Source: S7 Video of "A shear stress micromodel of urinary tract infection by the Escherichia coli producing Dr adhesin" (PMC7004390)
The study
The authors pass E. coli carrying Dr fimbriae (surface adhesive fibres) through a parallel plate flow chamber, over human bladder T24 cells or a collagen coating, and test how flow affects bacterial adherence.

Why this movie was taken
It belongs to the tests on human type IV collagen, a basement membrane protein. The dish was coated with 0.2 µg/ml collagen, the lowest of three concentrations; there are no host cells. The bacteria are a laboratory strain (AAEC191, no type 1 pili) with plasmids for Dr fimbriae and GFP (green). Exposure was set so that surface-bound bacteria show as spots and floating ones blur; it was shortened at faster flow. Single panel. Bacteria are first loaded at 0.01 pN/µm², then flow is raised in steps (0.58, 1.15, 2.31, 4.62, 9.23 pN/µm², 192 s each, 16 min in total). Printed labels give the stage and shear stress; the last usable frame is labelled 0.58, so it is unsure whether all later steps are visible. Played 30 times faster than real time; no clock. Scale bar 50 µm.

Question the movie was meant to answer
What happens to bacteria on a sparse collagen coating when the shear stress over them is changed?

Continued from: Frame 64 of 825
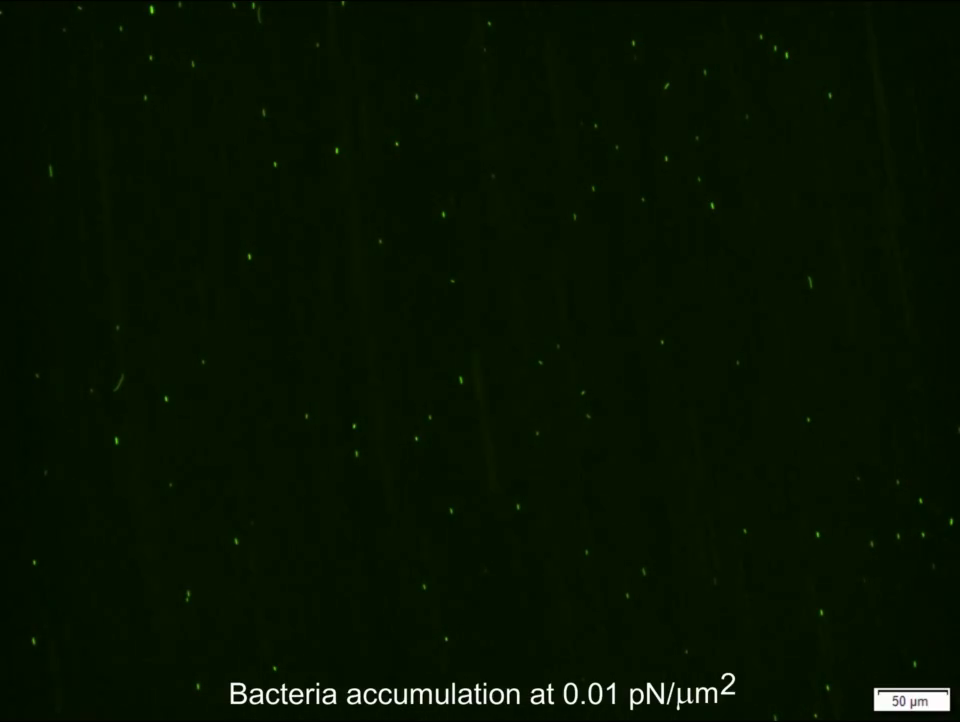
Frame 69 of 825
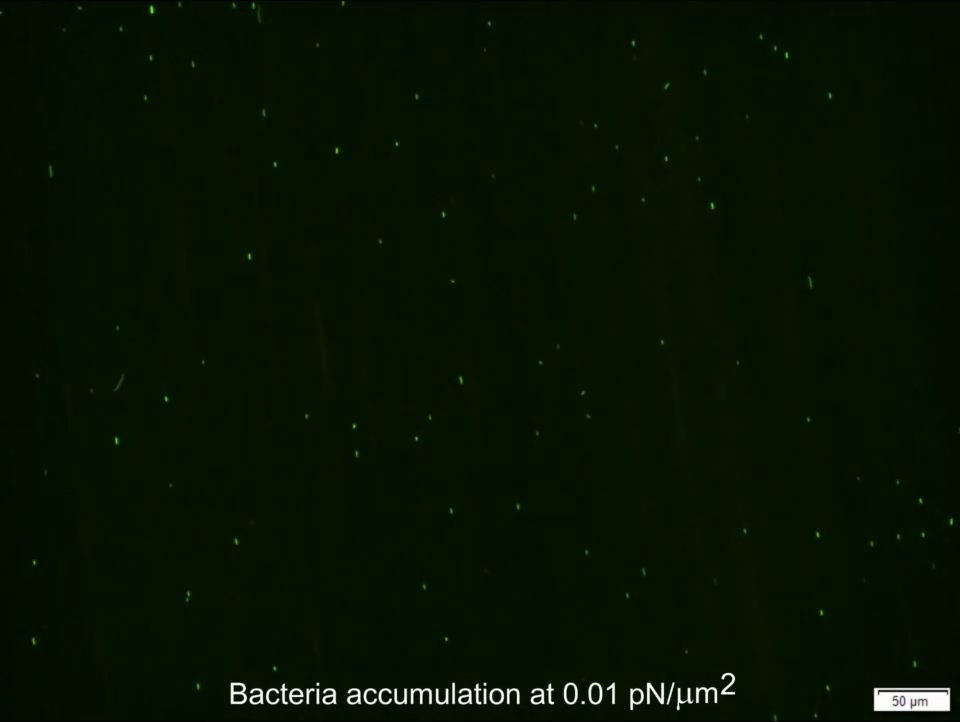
The attached bacteria did not visibly change over probably another 4–6 seconds of weak drag. The bent cell, the close pair and the obliquely held rods keep their places and angles, while other cells pass as faint, nearly straight streaks with no clear capture or release. So short an interval leaves the 20-minute estimate of attachment time almost unchanged.

The steady GFP signal is useful for the coming test. The well-scored cells show no obvious fading, so they have stayed intact and near the focal plane, and bleaching is not yet mimicking detachment. That safeguard will weaken at 0.58 pN/µm², because the exposure is shortened at faster flow and dim but still attached bacteria could drop below detection. Loss of bright cells, or a cell seen sliding away, would be better evidence that force has broken its contacts.

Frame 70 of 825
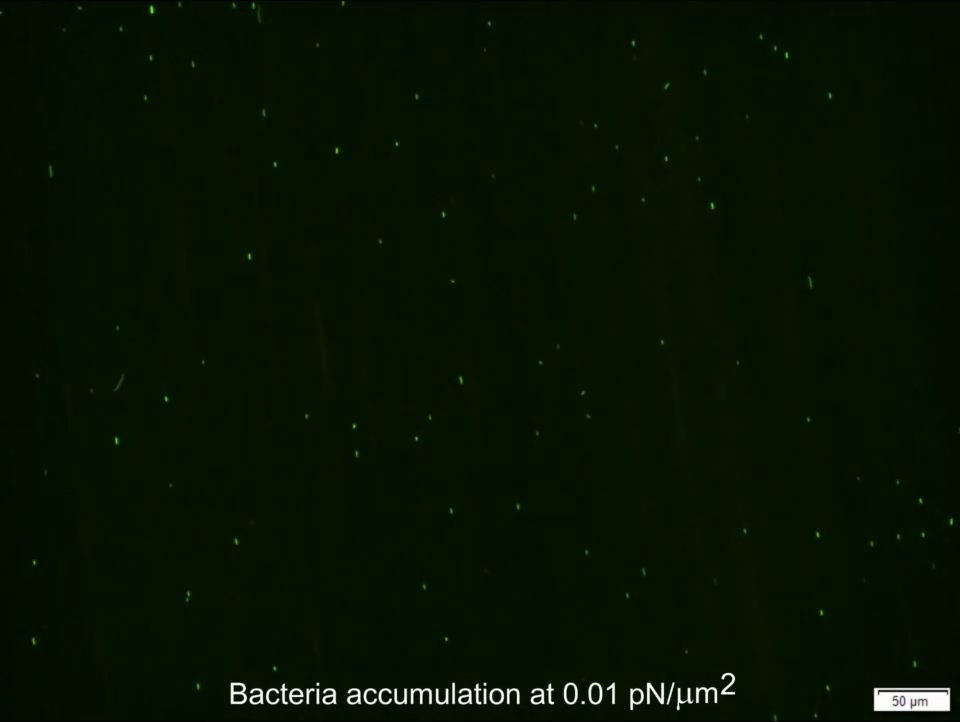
The attached bacteria keep their hold around this moment. The bent cell, the close pair and the oblique rods keep their places and angles, with no clear landing, release or turn, while the faint streaks of passing cells are replaced within two to three seconds. Flow is therefore still running over a population that does not yield to it.

The nominal second here adds almost nothing to the attachment estimate, which stays at about 20 minutes or more for this retained population under weak drag. A brief let-go and recapture between exposures would go unseen. What the contacts do under a stronger pull remains untested, since the chamber is still in loading.

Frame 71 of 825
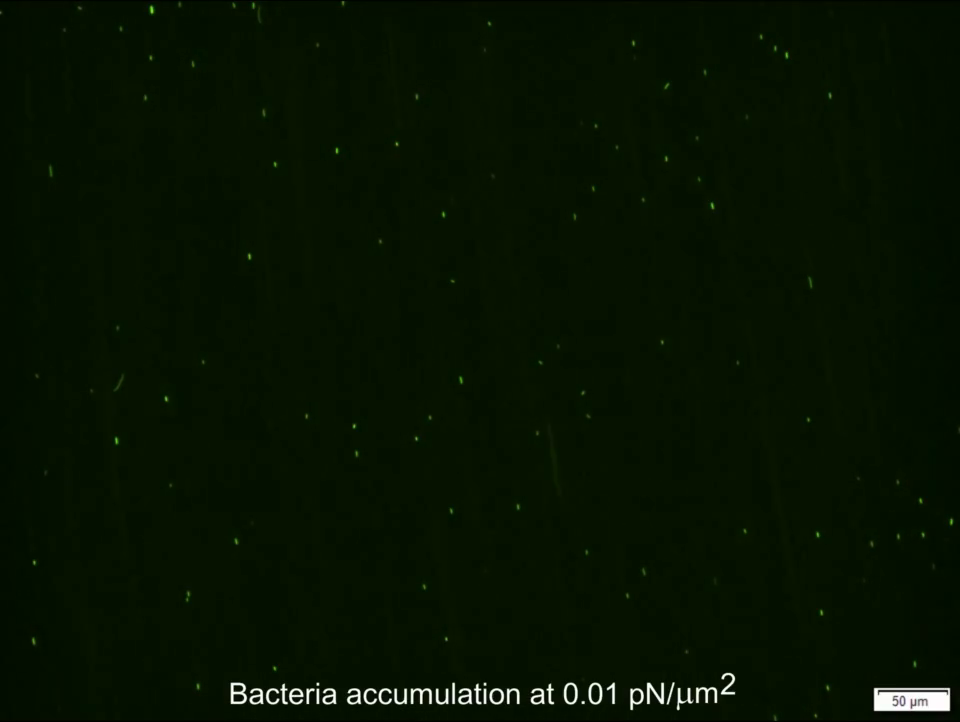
The attached bacteria keep their hold for probably another second of weak drag. The bent cell, the close pair and the oblique rods stay at the same places and angles. This is a fresh exposure, because the streaks have changed, so it adds slightly to the estimated attachment time.

One passing bacterium is a better candidate for capture than the high, fast cells described earlier. Its streak is fairly distinct and only about 50 µm long, which for an exposure of one to three seconds puts it roughly 2–5 µm above the surface. I estimate it would need about 10–30 seconds to cross the field, long enough for diffusion to carry even a non-swimming cell a few micrometres. So some arrivals within view are plausible, and the earlier argument that cells in suspension can hardly reach the collagen applies only to higher ones. This cell passes near an anchored rod without visibly displacing it, and no capture is evident.

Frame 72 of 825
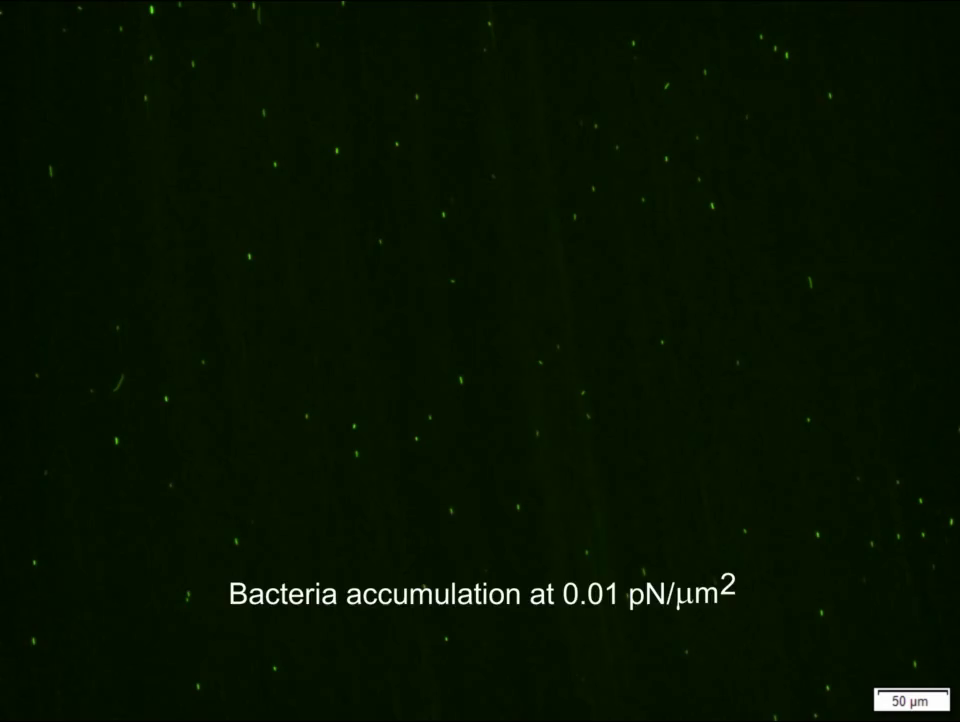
The attached bacteria hold on through probably another second of weak drag. The bent cell, the close pair and the oblique rods keep their places and angles, with no clear landing, release or sliding. A few anchored cells are now behind the stage label, which has shifted, so their disappearance is not detachment.

The low-passing bacterium I called a better candidate for capture was apparently not captured in view. Its 50 µm streak is gone, and no new compact cell lies along its path, only faint, longer streaks. I also expected a similar streak further along if it was crossing slowly. It may have moved out of focus, or more time may have passed between exposures than I assumed, so my 2–5 µm height and 10–30 second crossing estimates for that cell are less secure. One missed capture says little about the chance of sticking on contact, because nothing shows that it touched the collagen.

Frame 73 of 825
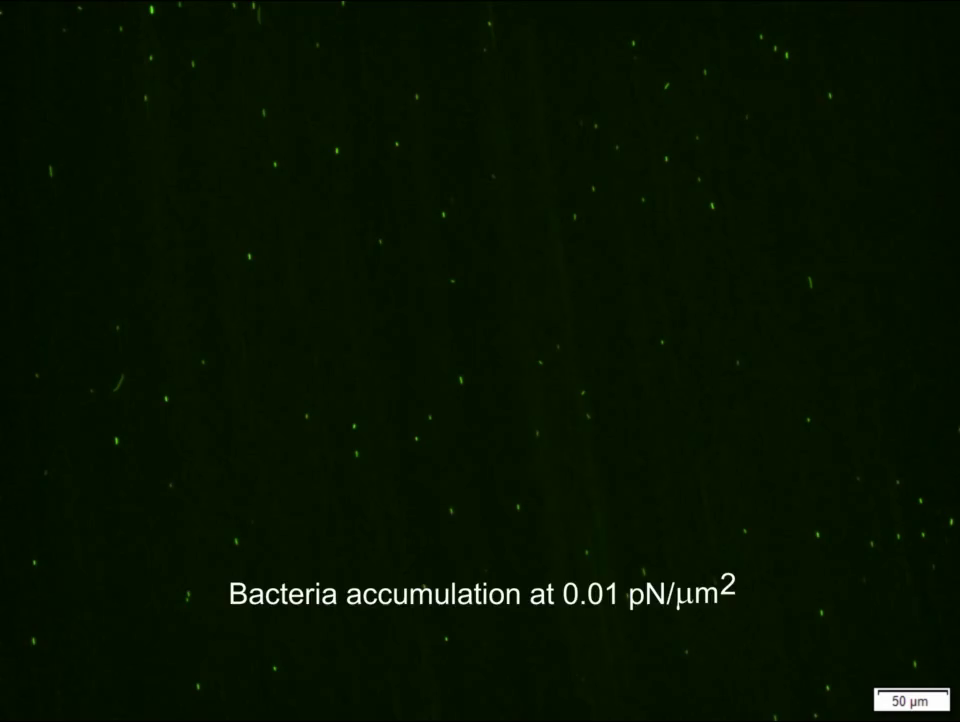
The attached bacteria hold through probably another second or two of weak drag. The anchored cells, including the bent one, the close pair and the oblique rods, keep their places and angles. The low-passing bacterium has not come back into view, either as a compact cell on the surface or as a similar short streak, so there is still no sign that it was captured.

Passing cells leave different streaks every two to three seconds throughout this part of loading, so the stillness of the anchored cells is real and not a repeated image. So brief an interval leaves the attachment estimate at about 20 minutes or more for this retained population. The chamber is still in loading, so the contacts have not yet faced a stronger pull.

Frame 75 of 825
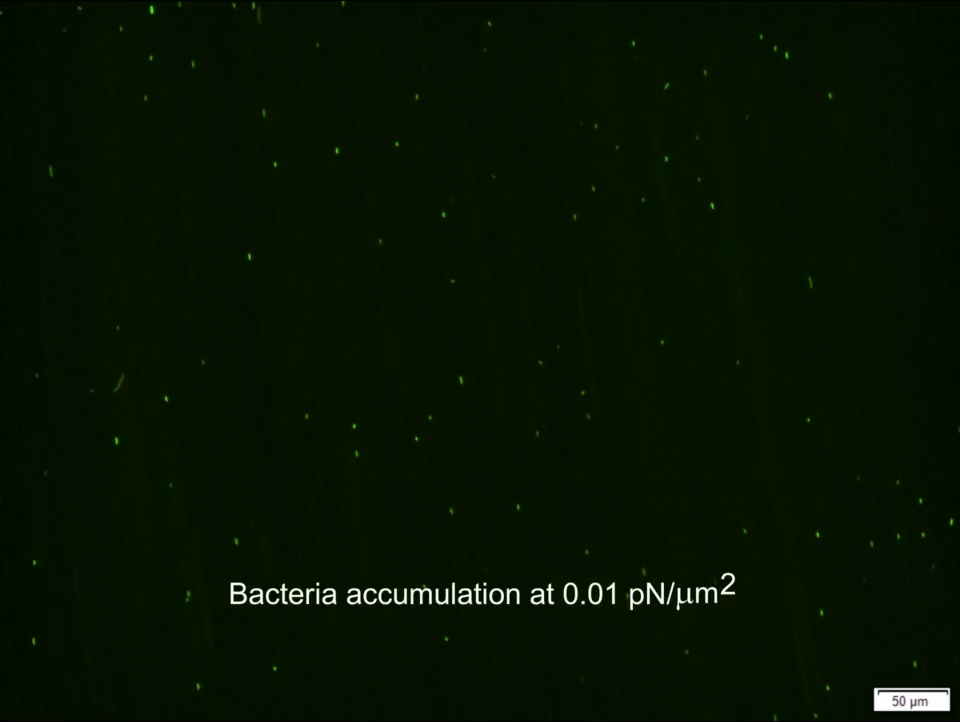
The attached bacteria keep their hold through probably another 1–2 seconds of weak drag. This is a fresh exposure, because the faint streaks of passing cells now lie along different paths, while the bent cell, the close pair and the oblique rods stay put. No landing, release or sliding is clear, so the interval adds only slightly to the attachment estimate.

The way the rods lie suggests that they may not all be held alike. About three-quarters of some 80 measurable rods lie within roughly 10° of the flow axis, as a cell pivoting on one anchor would, so for them a single-site tether is still possible. They could equally have been turned by the flow as they landed and be held along their length. The few oblique rods resist turning and are more likely to have several contacts. If that difference is real, some aligned cells should let go or swing first at 0.58 pN/µm². Rods this small give only rough angles, so this is a guess for the next step to test.

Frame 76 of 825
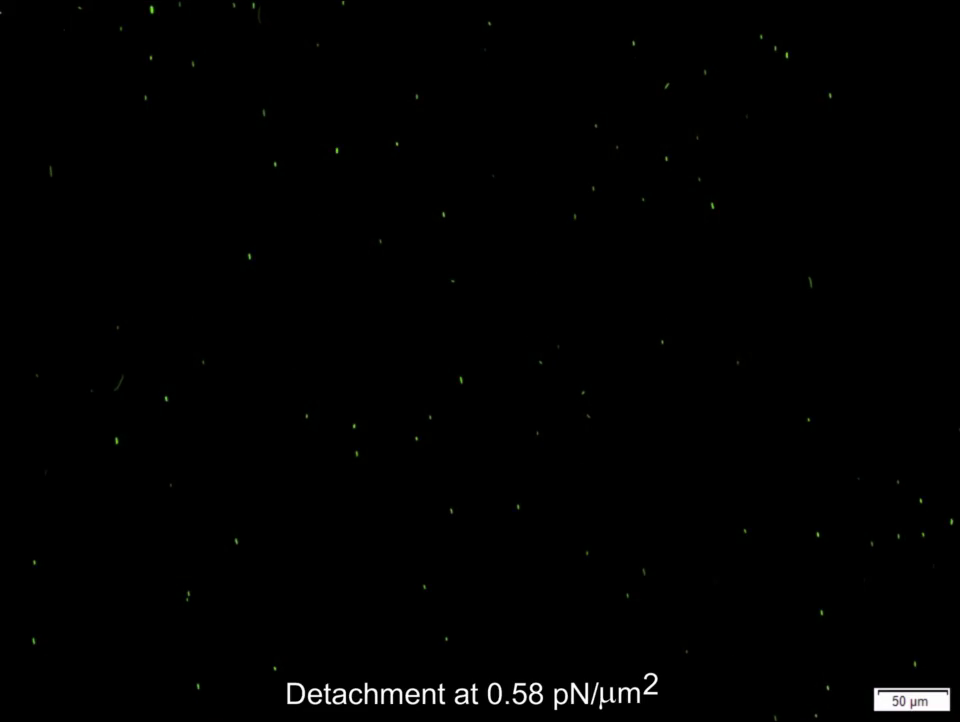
The bacteria have now entered the first detachment step, labelled 0.58 pN/µm², and all the clearly visible cells keep their hold. The bent cell, the close pair, the oblique rods and the aligned rods all keep their places and angles. If the new flow is already fully established, each cell bears several piconewtons by my earlier estimate, and a rod free to pivot should swing downstream in well under a second. That would strengthen the case for several contacts on the oblique cells. The aligned rods have not let go first, as I guessed some might, but this is only the start of the step.

The passing streaks and background glow are gone, as expected when a shorter exposure spreads faster cells' light too thinly, so suspended bacteria may still be present. About five of the faintest spots also drop out, which I do not count as release. Cells uncovered by the moved label are not new landings.

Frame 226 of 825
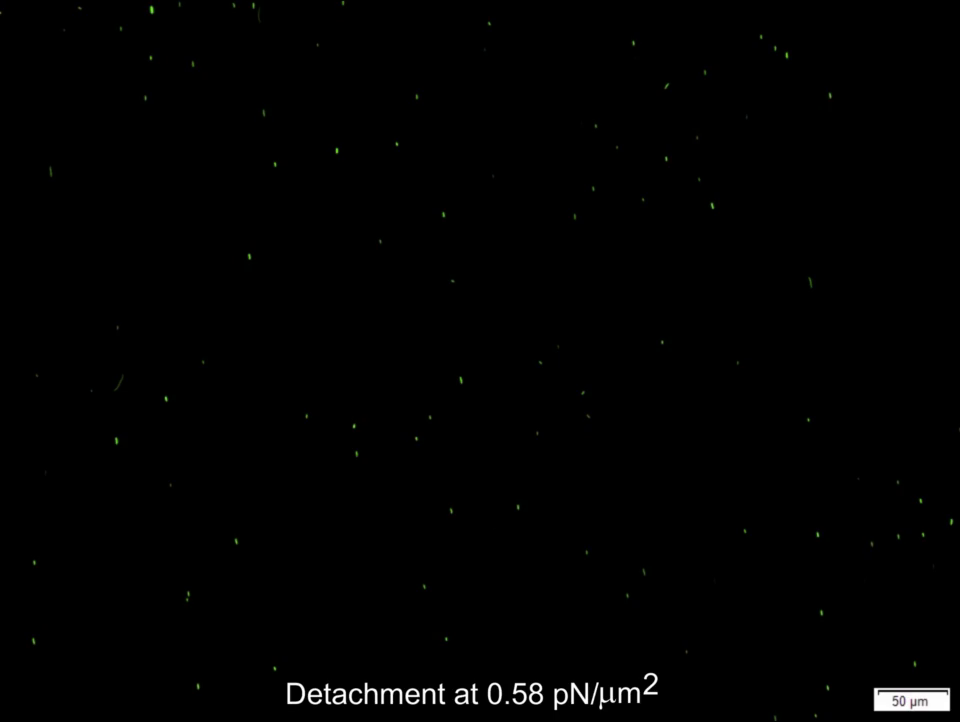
The bacteria resist the stronger pull: all of about 86 well-scored cells, including the bent one, the close pair and the oblique rods, remain through the 0.58 pN/µm² step, with no clear release or turning. If frames track time on average, this covers roughly three minutes. By my estimate that raises the mean attachment time to about 90 minutes or more under several piconewtons per cell, so this drag has not measurably weakened the contacts. The clearer cells shift by less than about half a micrometre, which limits steady creep to about 0.003 µm/s and argues against slow rolling.

My guess that aligned rods would let go or swing first is not supported, so single weak tethers now seem less likely for them too. Several fimbriae probably share the load, but a few strong bonds, force-strengthened bonds or nonspecific sticking would look the same. About two-thirds of the way through, one bacterium crosses as a blurred streak roughly 30 µm long and is gone within about three seconds, without displacing its neighbours. Suspended cells are therefore still being carried past, although one streak cannot confirm the labelled stress. Higher steps are needed to find the breaking point.

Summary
Flow carries these fimbriated E. coli across a sparse collagen coating and drags on any that bind, so each cell stays only while its surface contacts outlast that pull. The movie opens with about 90 bacteria already attached. Through about 1.5 minutes of loading at 0.01 pN/µm² (frames 1–75), the anchored cells keep their places and angles while others stream past, with no clear capture or release.

Five detachment steps of about 150 frames each then follow, all visible. Of about 86 well-scored bacteria, all remain at the end of 0.58 pN/µm² (frame 225), 85 after 1.15 (frame 375), 85 after 2.31 (frame 525), 82 after 4.62 (frame 675) and 67 after 9.23 (frame 825). One member of the close pair is the loss at 1.15 (frames 283–285). The three losses at 4.62 come within about 15 seconds of the change. At 9.23, about eight cells leave in the first 5–6 seconds, and the bent cell goes later (frames 765–767). Times assume that the 192-second steps fill frames 76–825.

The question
The movie answers it for this coating. Raising shear 58-fold removes none of the well-scored cells, and serious loss begins only at the top step, where 15 of 82 go, yet nearly four-fifths of the starting cells still hold. Release grows with force, with no sign that stronger flow improves holding. That fits the slip-bond behaviour reported for Dr fimbriae on host cells (PMC13608002), but each cell probably has many bonds, so single-bond behaviour is not measured. Bright cells vanish while much dimmer neighbours stay, so the shortened exposure does not explain these losses.

In the paper's controls, bacteria without Dr fimbriae leave no stationary cells on collagen in the stretches checked, and Dr-carrying cells hardly settle on passivated plastic. Both support fimbria–collagen attachment. Related Dr-carrying bacteria do adhere to bare glass and untreated polystyrene (PMC13608002), so some nonspecific holding remains possible. The cells here were also preselected as stable binders.

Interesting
1. Some rods partly fail before they let go. One jumps about 3 µm along the flow axis and tilts the other way at 1.15 (frames 243–245), another does so at 2.31 (frames 491–493); each holds again, and both leave soon after the change to 4.62. A jump of about one cell length fits a rod flipping end over end on a remaining tether, though a short slide would look similar. I am moderately sure some contacts broke first. Fast, high-magnification imaging, with flow reversal, would separate the two.

2. The bent cell, about 14 µm long, and several oblique rods do not swing downstream. The bent cell then leaves abruptly at 9.23, while at least one oblique rod keeps its angle to the end. They are probably held at several points along the body; I am moderately sure. The bent cell's length may add contacts but also drag. Membrane and fimbria stains during flow would show where each cell is held. Why it is so long is a guess: division may be delayed by the burden of making fimbriae and GFP, which strains carrying each plasmid alone could test.

3. No landing is clear during loading. In the paper's accumulation movie at this shear stress, the 0.2 µg/ml coating gathers only about 50 stationary cells in 16 minutes, against more than 300 at 2 or 20 µg/ml. Available collagen therefore probably limits capture more than arrival at the surface, and 2 µg/ml may already be close to saturating. I am fairly sure of the difference, less of its cause, because the three are single fields. Counting touches and captures by three-dimensional tracking across coatings would test it.

